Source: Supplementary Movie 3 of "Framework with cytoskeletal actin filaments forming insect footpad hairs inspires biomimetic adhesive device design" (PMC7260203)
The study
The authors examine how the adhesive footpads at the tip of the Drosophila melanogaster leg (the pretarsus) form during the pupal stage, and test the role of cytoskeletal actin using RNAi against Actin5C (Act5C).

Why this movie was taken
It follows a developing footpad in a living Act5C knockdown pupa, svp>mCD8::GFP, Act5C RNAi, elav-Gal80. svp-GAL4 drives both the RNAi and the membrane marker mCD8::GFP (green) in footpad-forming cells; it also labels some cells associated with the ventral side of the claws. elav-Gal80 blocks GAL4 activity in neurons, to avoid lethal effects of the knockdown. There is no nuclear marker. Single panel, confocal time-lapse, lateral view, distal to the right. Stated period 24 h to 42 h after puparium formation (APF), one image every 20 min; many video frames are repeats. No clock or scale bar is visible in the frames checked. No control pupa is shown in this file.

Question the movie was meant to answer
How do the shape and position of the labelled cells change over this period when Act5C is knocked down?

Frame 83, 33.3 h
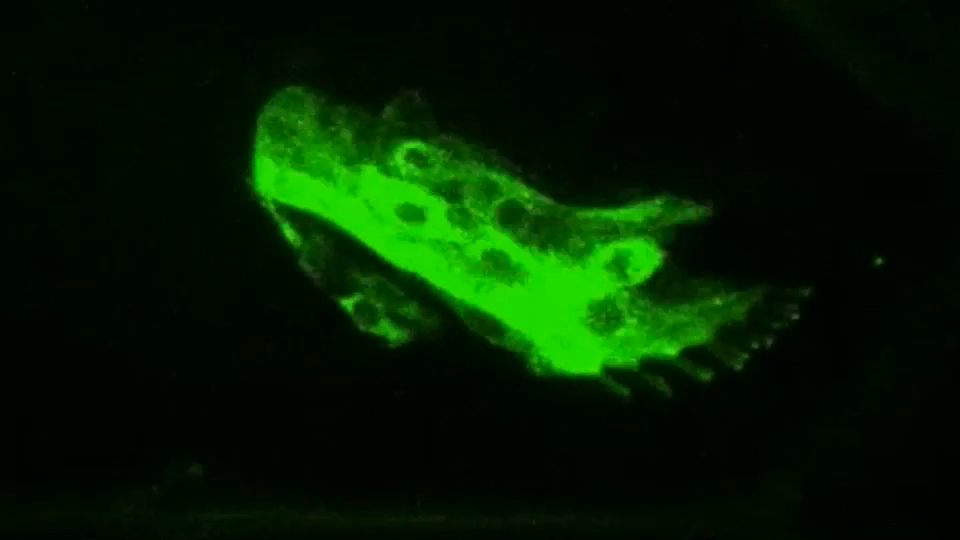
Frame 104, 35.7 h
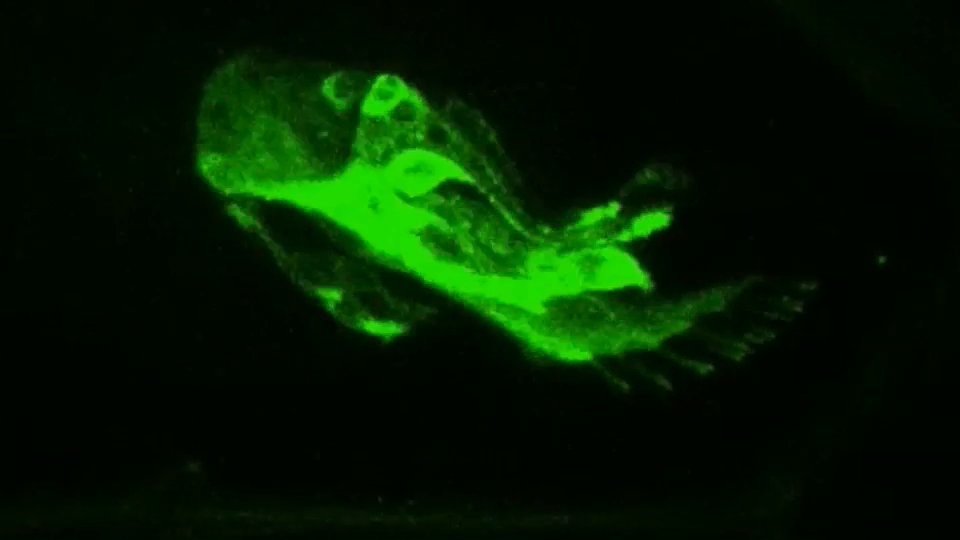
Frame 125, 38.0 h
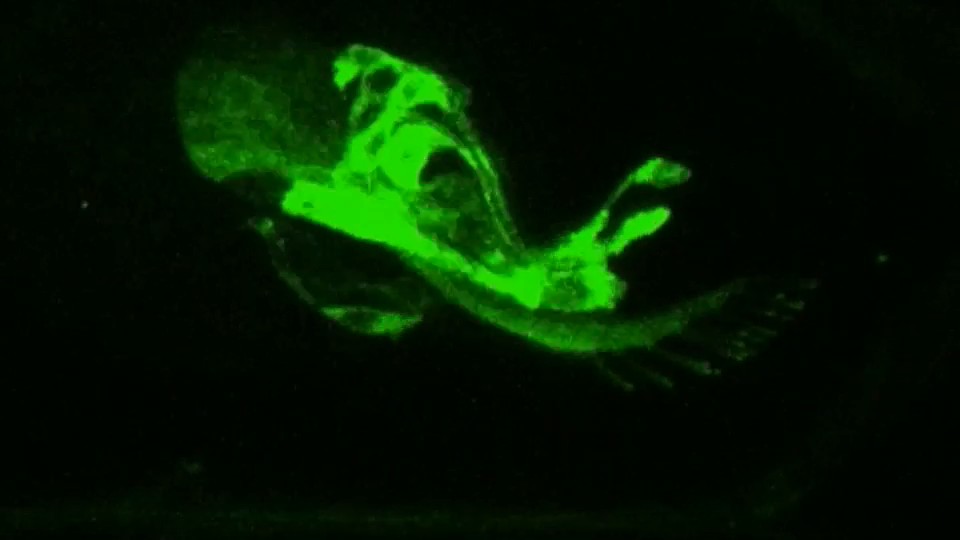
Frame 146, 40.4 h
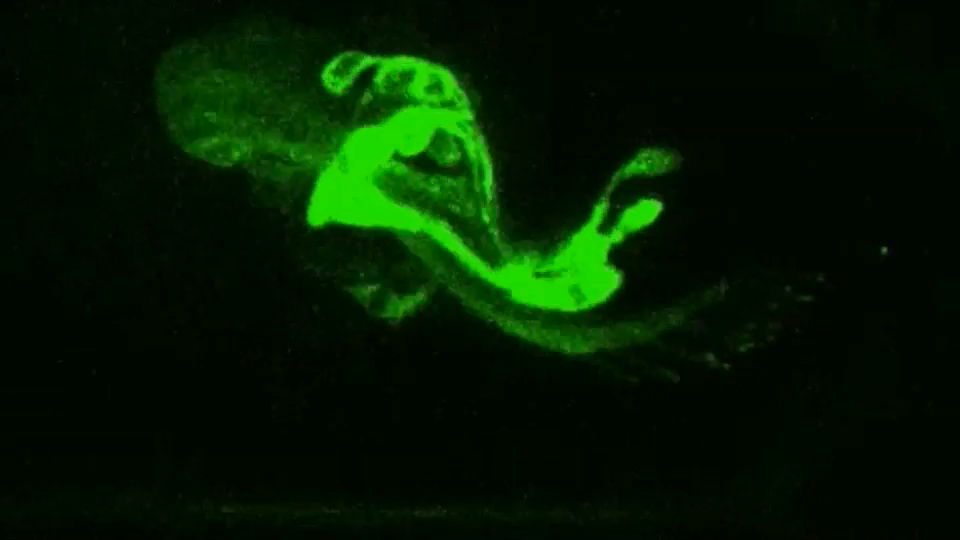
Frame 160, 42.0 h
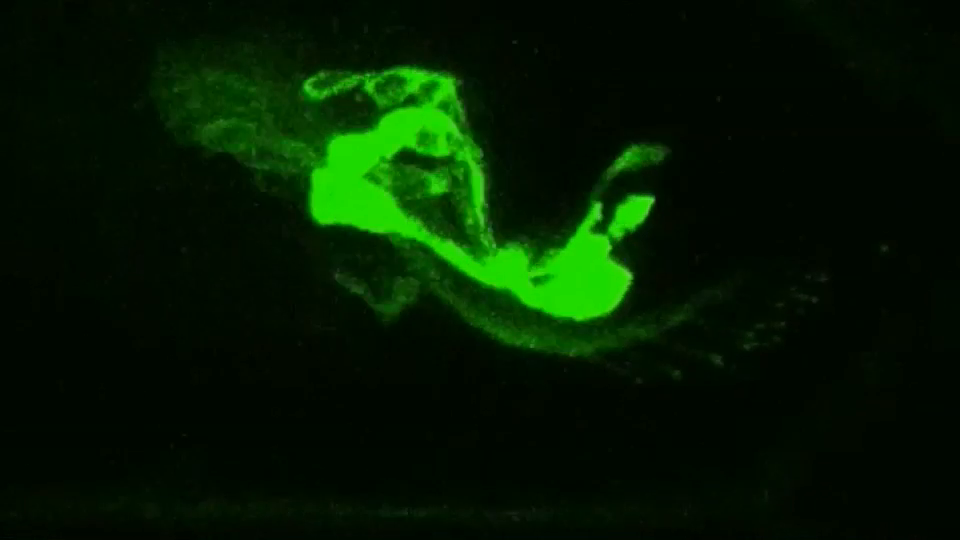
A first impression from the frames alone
Hair shafts and their layer lose membrane marker late while puncta at the tips persist. Seen: between about 37 and 42 h the layer and shafts fade until the distal hairs are mostly rows of tip dots. The dots hardly move, and neighbouring strong cells stay saturated. The layer does not brighten when the whole picture does at 40.4 h, and the notes report that the lobe dims much less than the layer by 40.1 h, so bleaching alone fits poorly. The notes also report that the control's layer and shafts stay labelled at these ages. Inference: with less Act5C the hairs may form but fail to keep their cytoplasm and membrane until cuticle encloses them. Early withdrawal would leave membrane caught at the tips. Loss of focus or a fall in svp-GAL4 activity could look the same.

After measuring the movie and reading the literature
Footpad hairs fade but many tips stay lit
In one fly pupa with less actin, the membrane label of three traced footpad hairs and their stalk fades about three- to four-fold while two of the three tips stay bright; three of five hairs in one normal pupa also become tip-bright, mostly later or more weakly, so whether the loss of actin causes this cannot be told.

What is missing comes first: whether lower Act5C causes this cannot be tested here. There is one knockdown footpad movie and one control, with different marker dose, genotype and imaging, and no marker for cytoplasm or cuticle.

Each footpad hair is a process of one cell. In the pupa the tips stay in place while cell bodies move back up the leg, leaving a thin stalk fringed with hairs. In this knockdown pupa, the mid-shafts of 3 of 3 traceable hairs fade 3- to 4-fold from about 35 to 42 h, and the stalk layer falls from 93 to 25 above background. Two of three tips keep most of their signal; their tip/shaft ratios rise from 1.3 to about 4.2 and from 1.8 to 3.6, beyond the error from placing the axes by hand. The third tip fades with its shaft. The unsaturated bulb of cell bodies falls only 40%, so layer/bulb drops from 1.11 to 0.49, more than uniform bleaching can do. The display step at 40.4 h comes after most of the change.

The inference that hairs empty too early is not established. Shafts do not fade more than the stalk. Adult knockdown hairs keep full stalks. And the control is not free of the effect: 3 of 5 hairs become tip-bright, reaching 5.1, 3.5 and 2.2. Wild-type hairs at 40-42 h carry little mCD8 over actin-rich shafts, and the knockdown pupa looks some four hours ahead (by eye).

Equally, the plain developmental reading is not clean. Two of 5 control hairs, the proximal ones nearest in position to those traced here, stay at 1.0-1.2 to 46 h. Control layer/bulb stays 2.5-3.1, and its tips are dimmer relative to the layer (0.27-0.61 against 0.85-1.7). A dimmed control still shows lines. An axis-free index of spottiness separates nothing.

The paper's own 42 h stills differ in the same direction, but the text and reviewer reply report no effect beyond malformed tips. The nearest opened paper besides the source, PMC10119690, gives no time course of label.

Verdict: fading and tip retention are seen; cause and mechanism are untested. Ordinary development in a dimmer, more advanced pupa is somewhat favoured (50%) over a knockdown-specific shortage of membrane in stalk and shafts (30%). Deciding test: marker-matched siblings imaged together, unsaturated, several pupae each, 34 to 60 h, with a cytoplasmic marker and phalloidin.

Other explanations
1. Knockdown-specific shortage of membrane label in stalk and shafts with stronger tip retention, whatever the mechanism (~30%). For: the 'against' list above, and Supplementary Fig. 5c/d differ the same way by eye. Against: 3 of 5 control hairs do it too; the axis-free index does not separate the genotypes; one animal each.
2. Hairs empty before cuticle encloses them, the first reader's inference (~5%, a subset of rival 1, not added). Against: shafts stay measurable and do not fade more than the layer; adult knockdown SEMs show full-length stalks with forked tips. Untested: cytoplasm and cuticle.
3. Bleaching or falling svp-GAL4 output as main cause (~13%). The bulb falls 40%, so a general decline contributes; one common factor cannot move hair 2 from 1.3 to 4.2 or layer/bulb from 1.11 to 0.49. Loss of synthesis with slow turnover at tips is not excluded.
4. Focus or tilt (~5%). Tips stay sharp and the fade is smooth over 7 h; stack depth unknown.
5. Display rescaling (~2%). Only the f146 step, after most of the fade.

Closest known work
PMC7260203 (source, opened) is nearest: Supplementary Fig. 5d shows the same look, unremarked.
PMC10119690 (opened): same group, svp-GAL4 with mCD8::GFP, wild-type and narrow-mutant footpads at about 40-44 h; cell processes reported normal, tips break at eclosion. No time course of label, no actin knockdown.
PMC7483531 (passages opened): mosquito bristles and scales in cytochalasin D, actin at tips and actin-poor shaft stretches. Differs in species, tissue, drug and marker.
PMC4510591 and PMC4346269: seen only as search openings, not used as evidence.
What is left as new: the measured time course of fading with retained tips (2 of 3 knockdown hairs, 3 of 5 control hairs), and the lower layer/bulb ratio in one knockdown pupa.

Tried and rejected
Rejected: uniform bleaching as the full account; the 40.4 h step as cause; 'absent in control'; 'shafts emptied more than the layer'; simple dimness as the full account (dimmed control keeps lines).
Did not work or went against a reading: column-threshold staging gave no usable edges, because neurons and dimming set them, so the ~4 h offset is by eye. The axis-free spot index does not separate genotypes: knockdown 4.1-6.0, control 3.5-9.2, dimmed control 3.5-8.2. Hair 1 shows no steady tip retention. Control d and e show none to 46 h, against the 'normal' reading.
Limits: large lobes and part of the early control layer saturated; hair axes by hand (jitter-tested); different scale, genotype and gain between movies. Searches on setae, bristles and wing hairs and footpads found no report.

